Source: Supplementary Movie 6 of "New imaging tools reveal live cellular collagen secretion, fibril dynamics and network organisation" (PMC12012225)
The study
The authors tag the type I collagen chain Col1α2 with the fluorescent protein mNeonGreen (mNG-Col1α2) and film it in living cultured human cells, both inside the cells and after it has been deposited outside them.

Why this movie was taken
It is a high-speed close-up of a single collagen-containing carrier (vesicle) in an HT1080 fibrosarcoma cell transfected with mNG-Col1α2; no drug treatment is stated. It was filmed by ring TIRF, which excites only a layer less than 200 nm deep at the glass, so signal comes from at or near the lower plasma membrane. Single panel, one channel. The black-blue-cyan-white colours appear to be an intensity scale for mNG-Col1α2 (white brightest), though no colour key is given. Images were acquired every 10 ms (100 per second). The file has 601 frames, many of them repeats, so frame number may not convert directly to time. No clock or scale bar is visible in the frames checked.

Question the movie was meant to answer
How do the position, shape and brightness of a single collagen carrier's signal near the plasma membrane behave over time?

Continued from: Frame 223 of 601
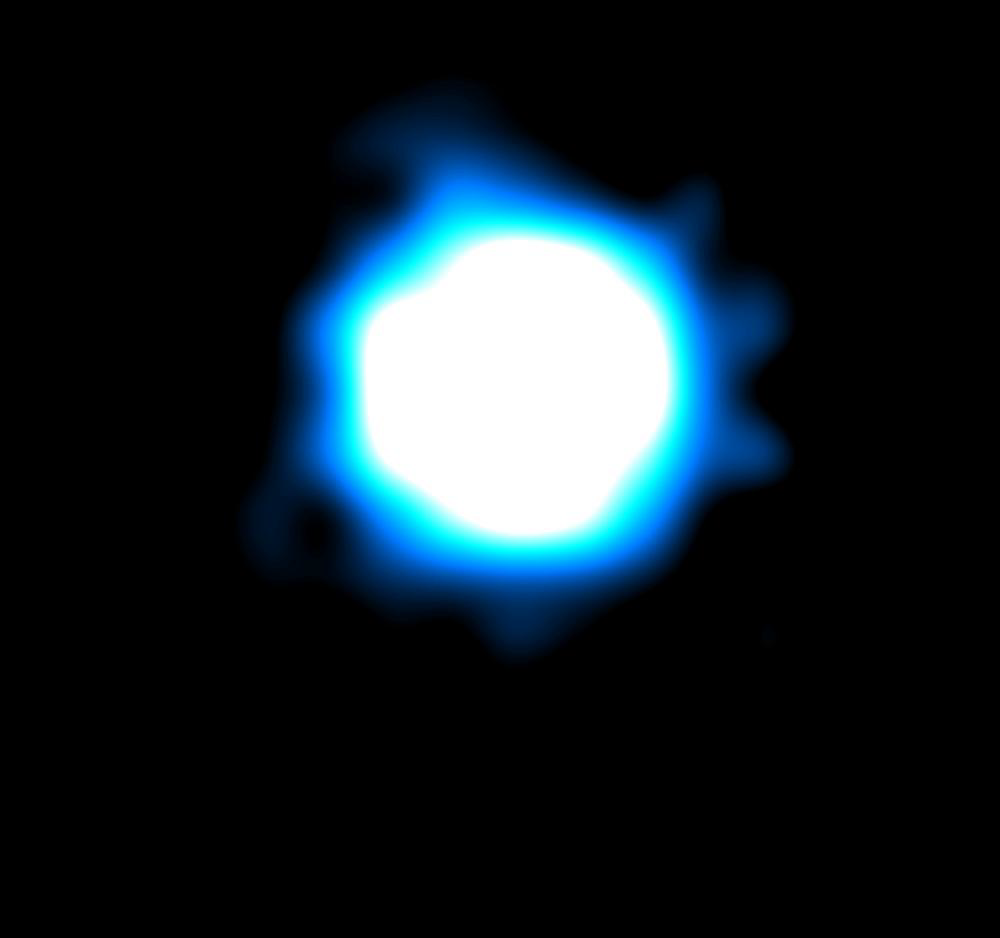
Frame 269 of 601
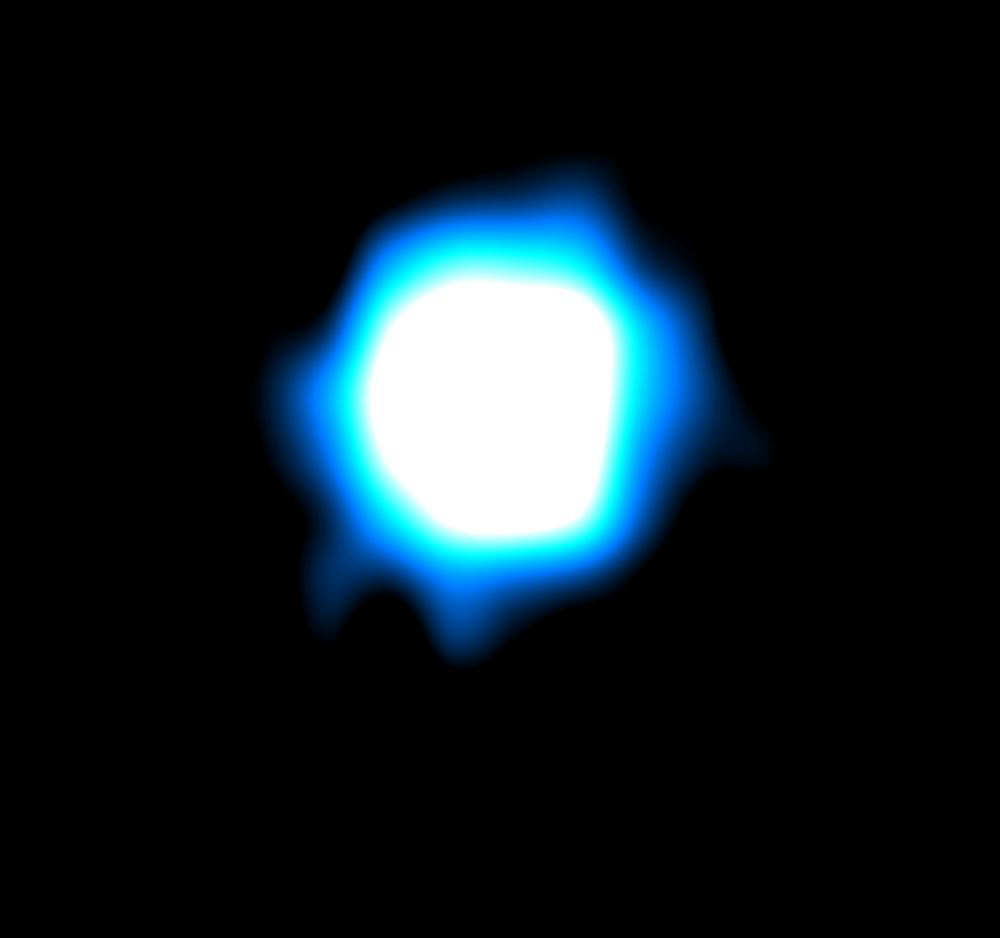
The collagen carrier stays nearly in place through this interval, then its signal weakens at the end. Its centre wavers by only a few hundredths of its visible width, so it is still confined and not being transported. Shifts this small may be mostly localisation noise.

The saturated mNG-Col1α2 core is largest around mid-interval, then drifts smaller. It loses about a fifth of its area over the last two images, leaving it more than a quarter below its peak, a larger change than its earlier flicker in this interval but similar in depth to dips that have already reversed. In the larger of those two drops the core retreats on two adjacent sides while the opposite edges barely move, so much of the apparent shift may reflect uneven dimming. The carrier may have lifted or tilted slightly from the glass, where a few tens of nanometres would noticeably reduce excitation. A noise dip, photobleaching or partial cargo loss are alternatives. The dimmer rim spreads no farther and the faint specks again vanish, so fusion is not supported. A quick recovery would point to bobbing or flicker; continued decline would favour withdrawal, bleaching or loss.

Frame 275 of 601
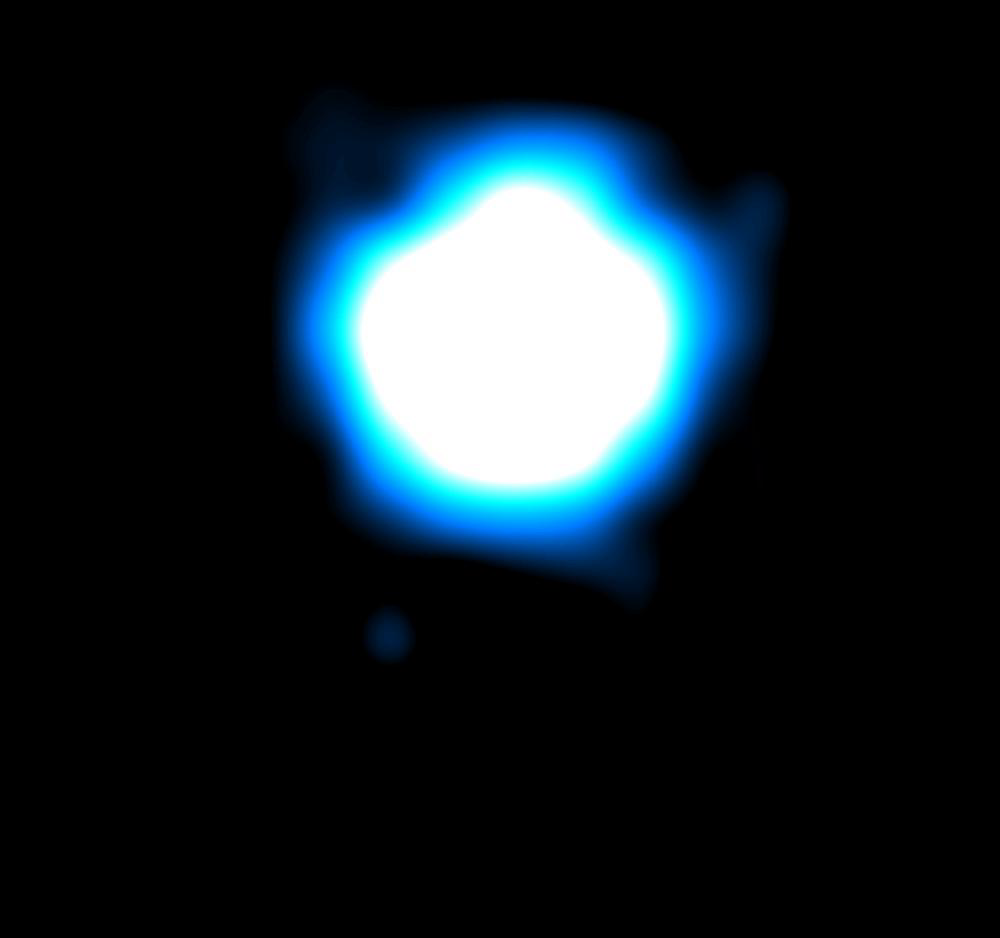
The carrier regains its signal, then hops sideways as a unit within its confined area. The saturated mNG-Col1α2 core recovers its lost area by the next distinct image and ends slightly larger. That reversal argues against photobleaching or cargo loss and fits a brief bob or tilt away from the glass, or a noise dip.

The first apparent displacement is mostly this recovery, because the core refills on the sides that had retreated while its opposite edge barely moves. After a near-pause, leading and trailing edges advance together by roughly one-eighth of the carrier's visible width, so this second shift is real movement. A slip within a cortical actin pocket, slack in a tether or a short motor tug could cause it; one hop cannot separate these from vibration.

The trailing edge leaves no trail of cargo, and the faint specks appear in new places each time, so fusion remains unsupported. The core's new peak is probably noise, like earlier outlines.

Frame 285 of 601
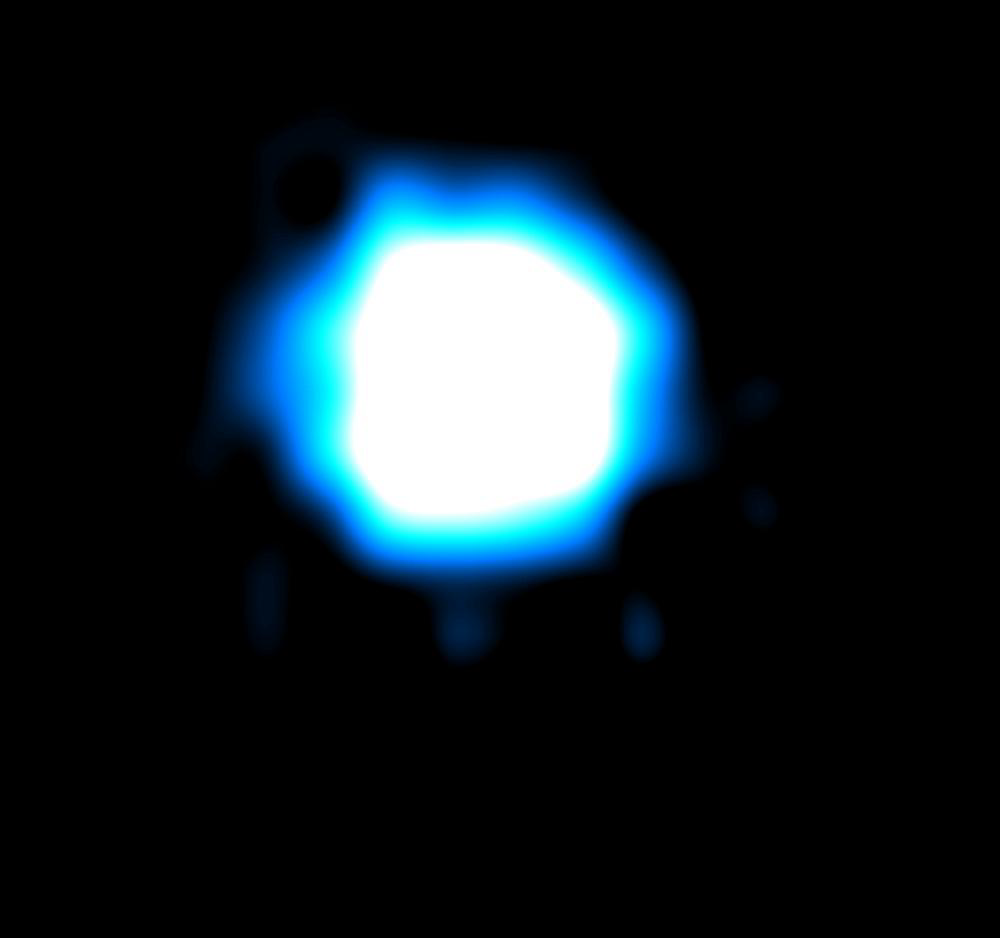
The collagen carrier makes another sudden sideways hop, after first wavering and nearly pausing. It slips slightly one way, reverses past its starting level and barely moves, then jumps back in roughly the first direction by about one-seventh of its visible width. The core's leading and trailing edges shift together, so this is displacement of the whole carrier, not uneven dimming like the earlier apparent move.

Small reversals punctuated by hops suggest a carrier moving within a compliant pocket, or on a tether that intermittently slackens, rather than one hauled steadily. A brief motor tug or vibration could produce the last step, and one step does not show escape from the cage.

The mNG-Col1α2 core becomes squarer but keeps nearly the same area, so neither withdrawal nor discharge is evident, though saturation could hide a small loss. Several faint specks now surround part of the carrier. Similar specks have come and gone near one fixed line that does not follow it, so noise remains likelier than released procollagen.

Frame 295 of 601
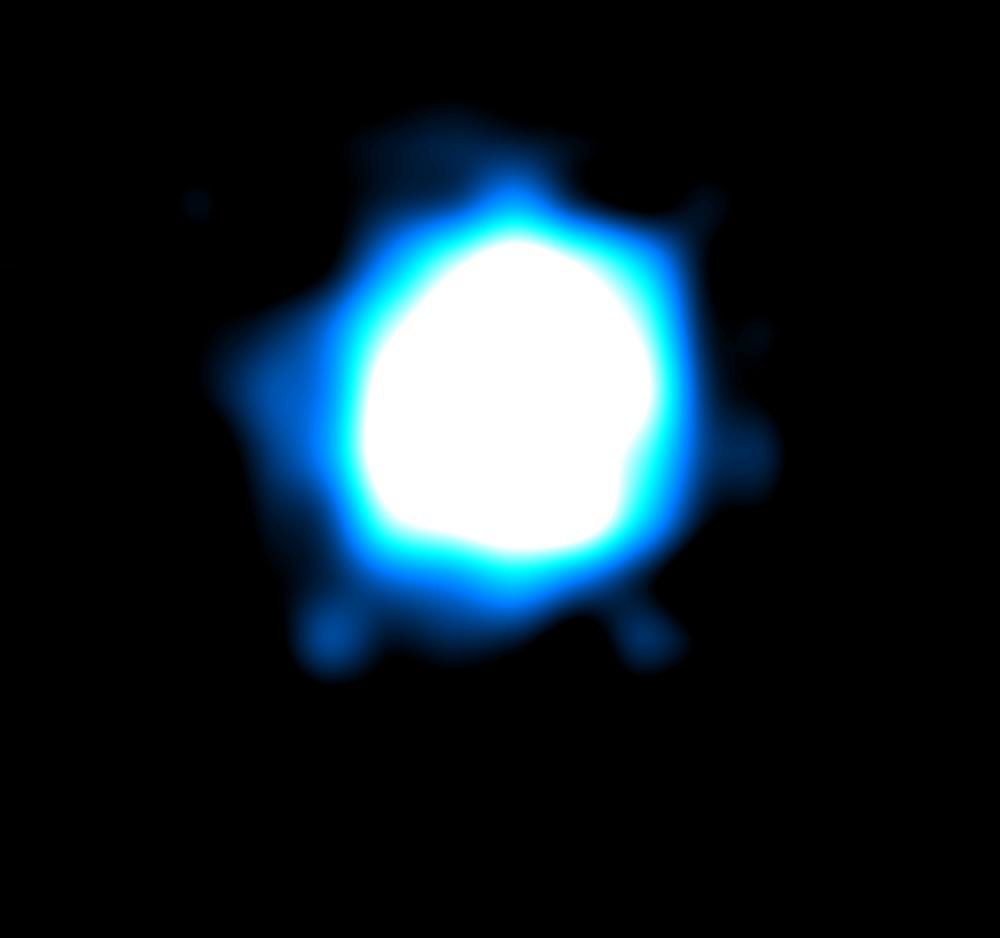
The collagen carrier keeps shuttling over the same small patch beside the lower plasma membrane, so its latest hop did not begin a transport run. It slips one way, reverses past its starting level in two moves, then jumps back in the first direction by roughly one-eighth of its visible width. Most of that motion cancels, leaving a net shift of well under a tenth, as a springy tether or compliant cortical pocket would allow.

In the last move the leading edge advances further than the trailing edge follows, so the mNG-Col1α2 core grows as well as shifts, ending perhaps a tenth or more larger in area. The surrounding dim signal also strengthens on several sides. A carrier dipping toward the glass would brighten both core and fringe, and so could a noise peak. Early fusion might also pair brightening with spread, but it would then need continued spreading and a fading core. The blobs again sit near the same fixed line, which favours noise.

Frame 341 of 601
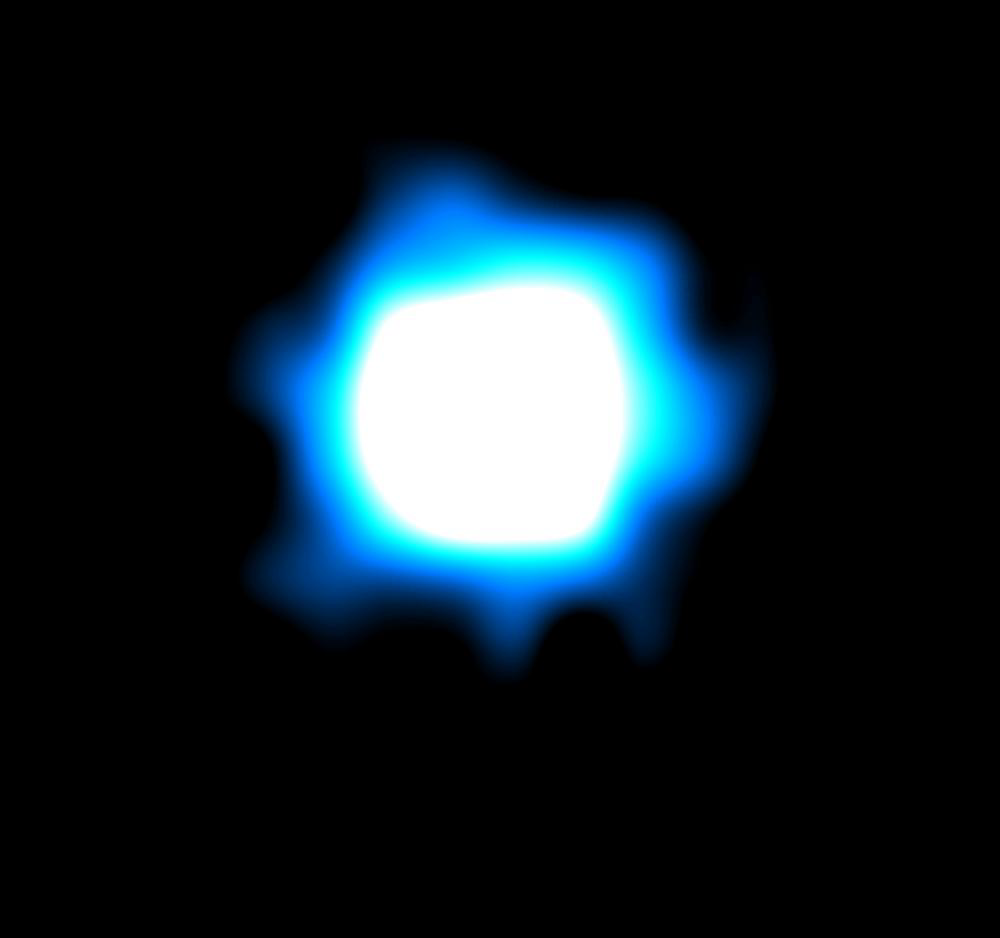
The collagen carrier is still confined beside the lower plasma membrane. It slides by about one-tenth of its visible width over several images, comes back slightly past its start in about three moves, then wavers back and forth over much of the same ground. In the first slide the core shifts without losing its compact form, so the carrier itself moves. This slide and return again suit an elastic tether or compliant cortical pocket better than sustained motor hauling.

The earlier core enlargement and stronger fringe did not lead to release. The core shrinks by about a fifth by frame 313, then refills within two images and soon exceeds its starting size, while the blobs disperse. That favours noise or brief dips and rises relative to the glass over early fusion.

At the end the mNG-Col1α2 core loses about a tenth of its area. One edge retreats while the opposite barely moves, so uneven dimming explains much of the apparent last shift. The fringe is ragged but reaches no farther than before. This is shallower than dips that have already reversed, so flicker, a slight tilt or noise is likeliest; partial cargo loss would need continued fading.

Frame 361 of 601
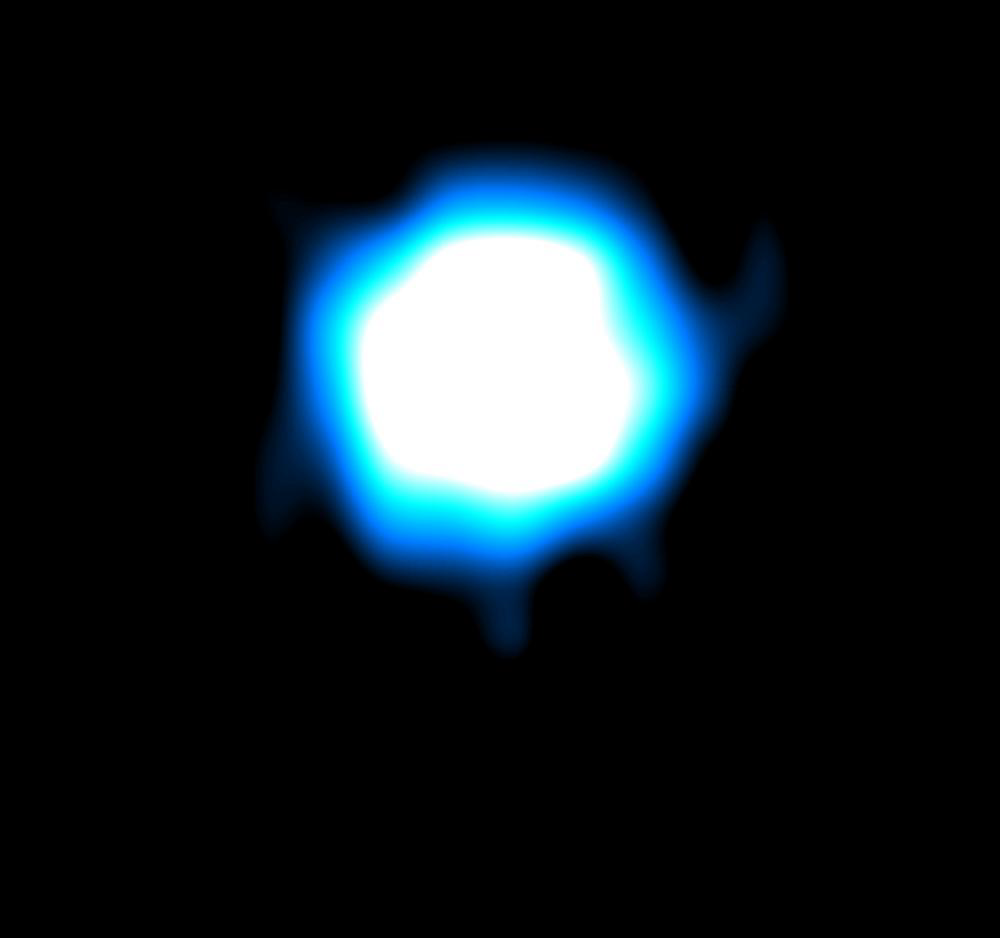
The collagen carrier regains its signal and keeps shuttling within its small patch beside the lower plasma membrane. The saturated mNG-Col1α2 core first recovers the area it had just lost, so that dimming was another brief tilt, lift or noise dip rather than cargo loss. Most of the first apparent shift is this refilling. The carrier then drifts a little farther the same way and jumps back as a unit by about one-twelfth of its visible width, leading and trailing edges moving together.

After more wavering it moves out again in the direction of the earlier drift, over two successive images, by a little under one-tenth of its width. Both edges advance, so this too is real displacement. Repeated swings in opposite directions along one line suit an elastic tether or a compliant cortical pocket; a brief motor tug or vibration could also contribute.

The core shrinks a few images before the final move and stays smaller, about 15% below its largest size here but within earlier reversible dips, while the fringe does not spread, so neither withdrawal nor fusion is established. Two thin projections recur at fixed sites on the trailing side without following the carrier, which suggests imaging texture rather than membrane tubules or escaping procollagen.

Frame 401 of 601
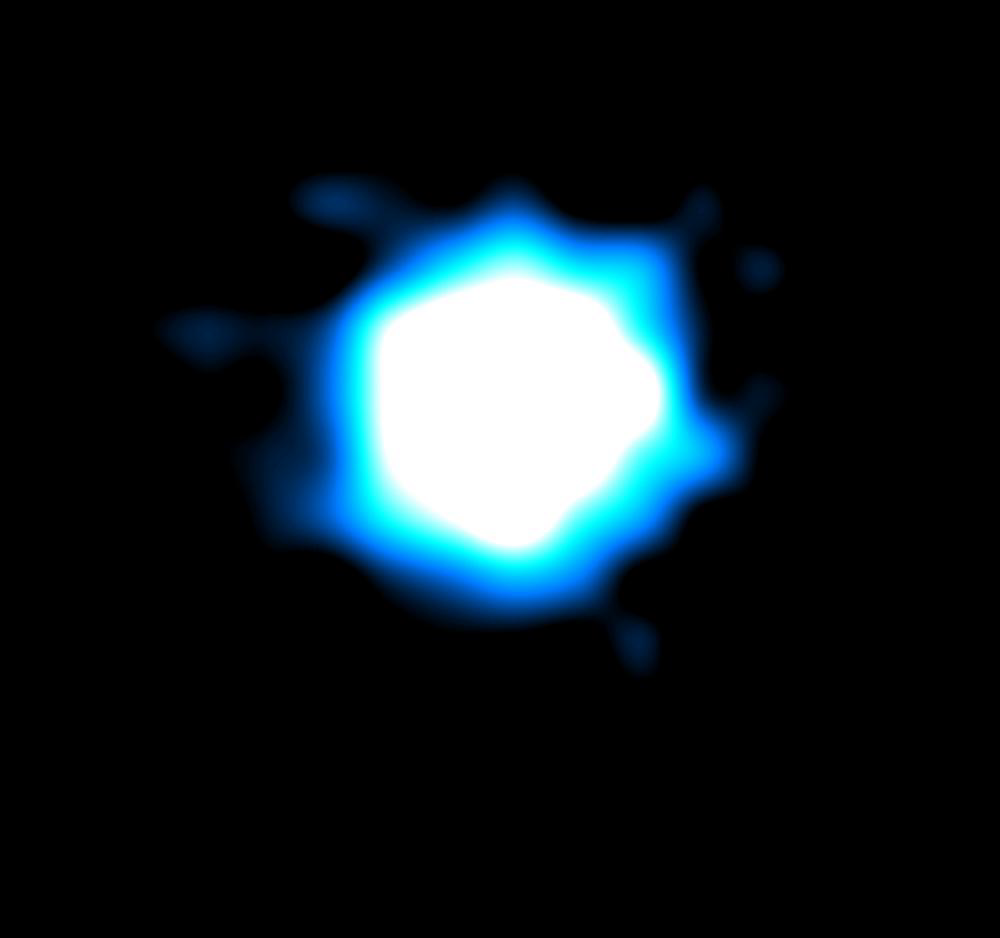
The collagen carrier gives up its latest displacement almost at once and rocks along that same line beside the lower plasma membrane. Later in the interval it makes at least five jumps of about one-tenth of its visible width, in both directions, and in the largest of them the whole core shifts. Its steps along this line are about three times larger than those across it. Motion favouring one axis could reflect an elongated pocket in cortical actin or a tether; directional vibration would look similar.

The mNG-Col1α2 core quickly regains the area lost before. Near the end, at frame 397, it shows the deepest dip since the carrier settled: the core loses about a fifth of its area in one image and the dimmer rim contracts with it, so the whole signal weakens in place. The core refills by the next distinct image. This pattern fits a brief lift from the glass, though one noisy exposure could do the same, and the reversal argues against cargo loss.

The core ends slightly smaller and more angular, within earlier flicker. Faint patches now reach farther out on one side, but others recur along the same fixed line, and the core has not clearly faded. Noise remains likelier than release, unless the outlying signal persists and spreads.

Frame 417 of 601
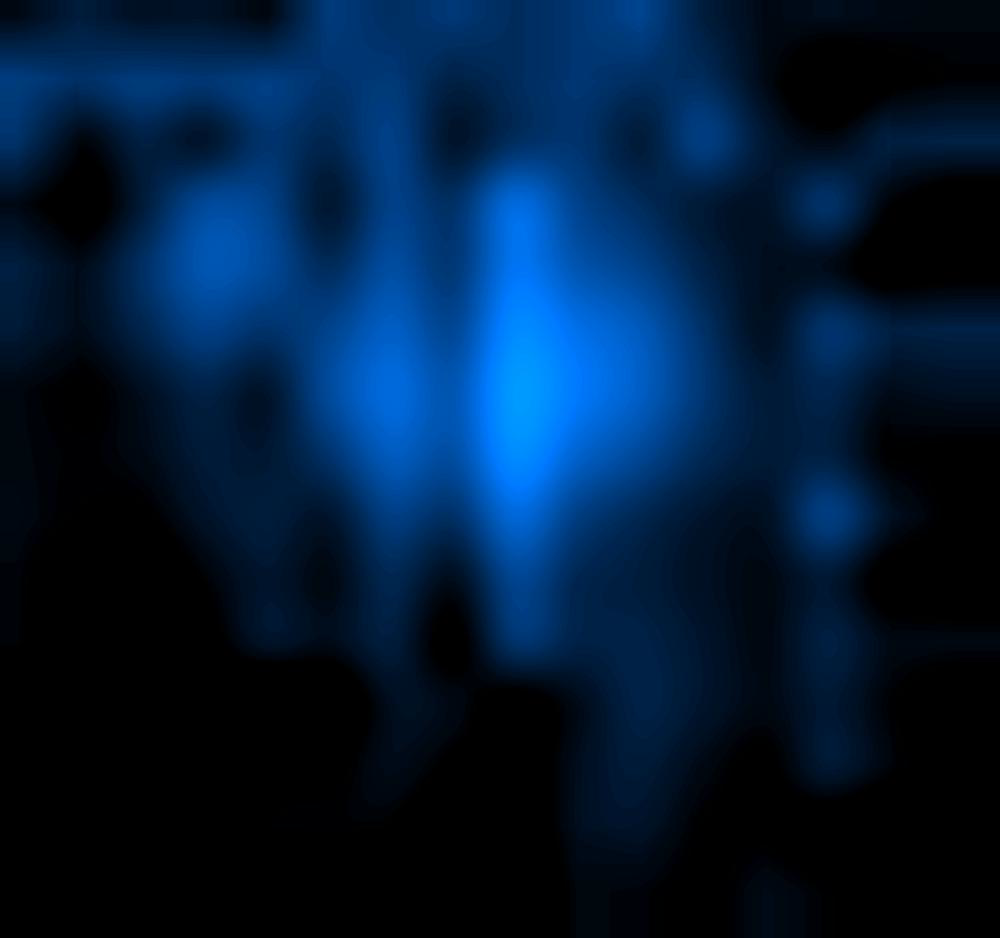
The carrier's compact collagen signal collapses abruptly, the first candidate for release in this movie. Just before, the carrier held its place more tightly than at any time since it settled, to within a few hundredths of its visible width. Its mNG-Col1α2 core enlarged and rounded, then shrank by about a fifth over two images, within earlier reversible dips. Then the saturated core is gone: a dim streak remains near its centre, and weak signal spreads well beyond the old rim, most strongly toward the side from which the carrier first arrived.

Withdrawal from the glass should dim the spot in place. Instead, about half of the displayed signal now lies outside the old rim, where almost none was before, and the displayed total hardly falls, although saturation and the unknown display scale make that total only a rough guide. This better fits fusion and procollagen dispersing beneath the cell. If only tens of milliseconds passed, a freely diffusing molecule could probably travel a micrometre or so. No clear flash or expanding ring preceded the loss, although saturation could hide a flash.

The parallel stripes and scattered blobs look partly like noise or processing, and a focus jump or faulty exposure could mimic release. Rescaling of each image is less likely, because the empty field before the carrier arrived stayed black. A returning compact spot would favour an artefact; a haze that thins without recovery would favour fusion.

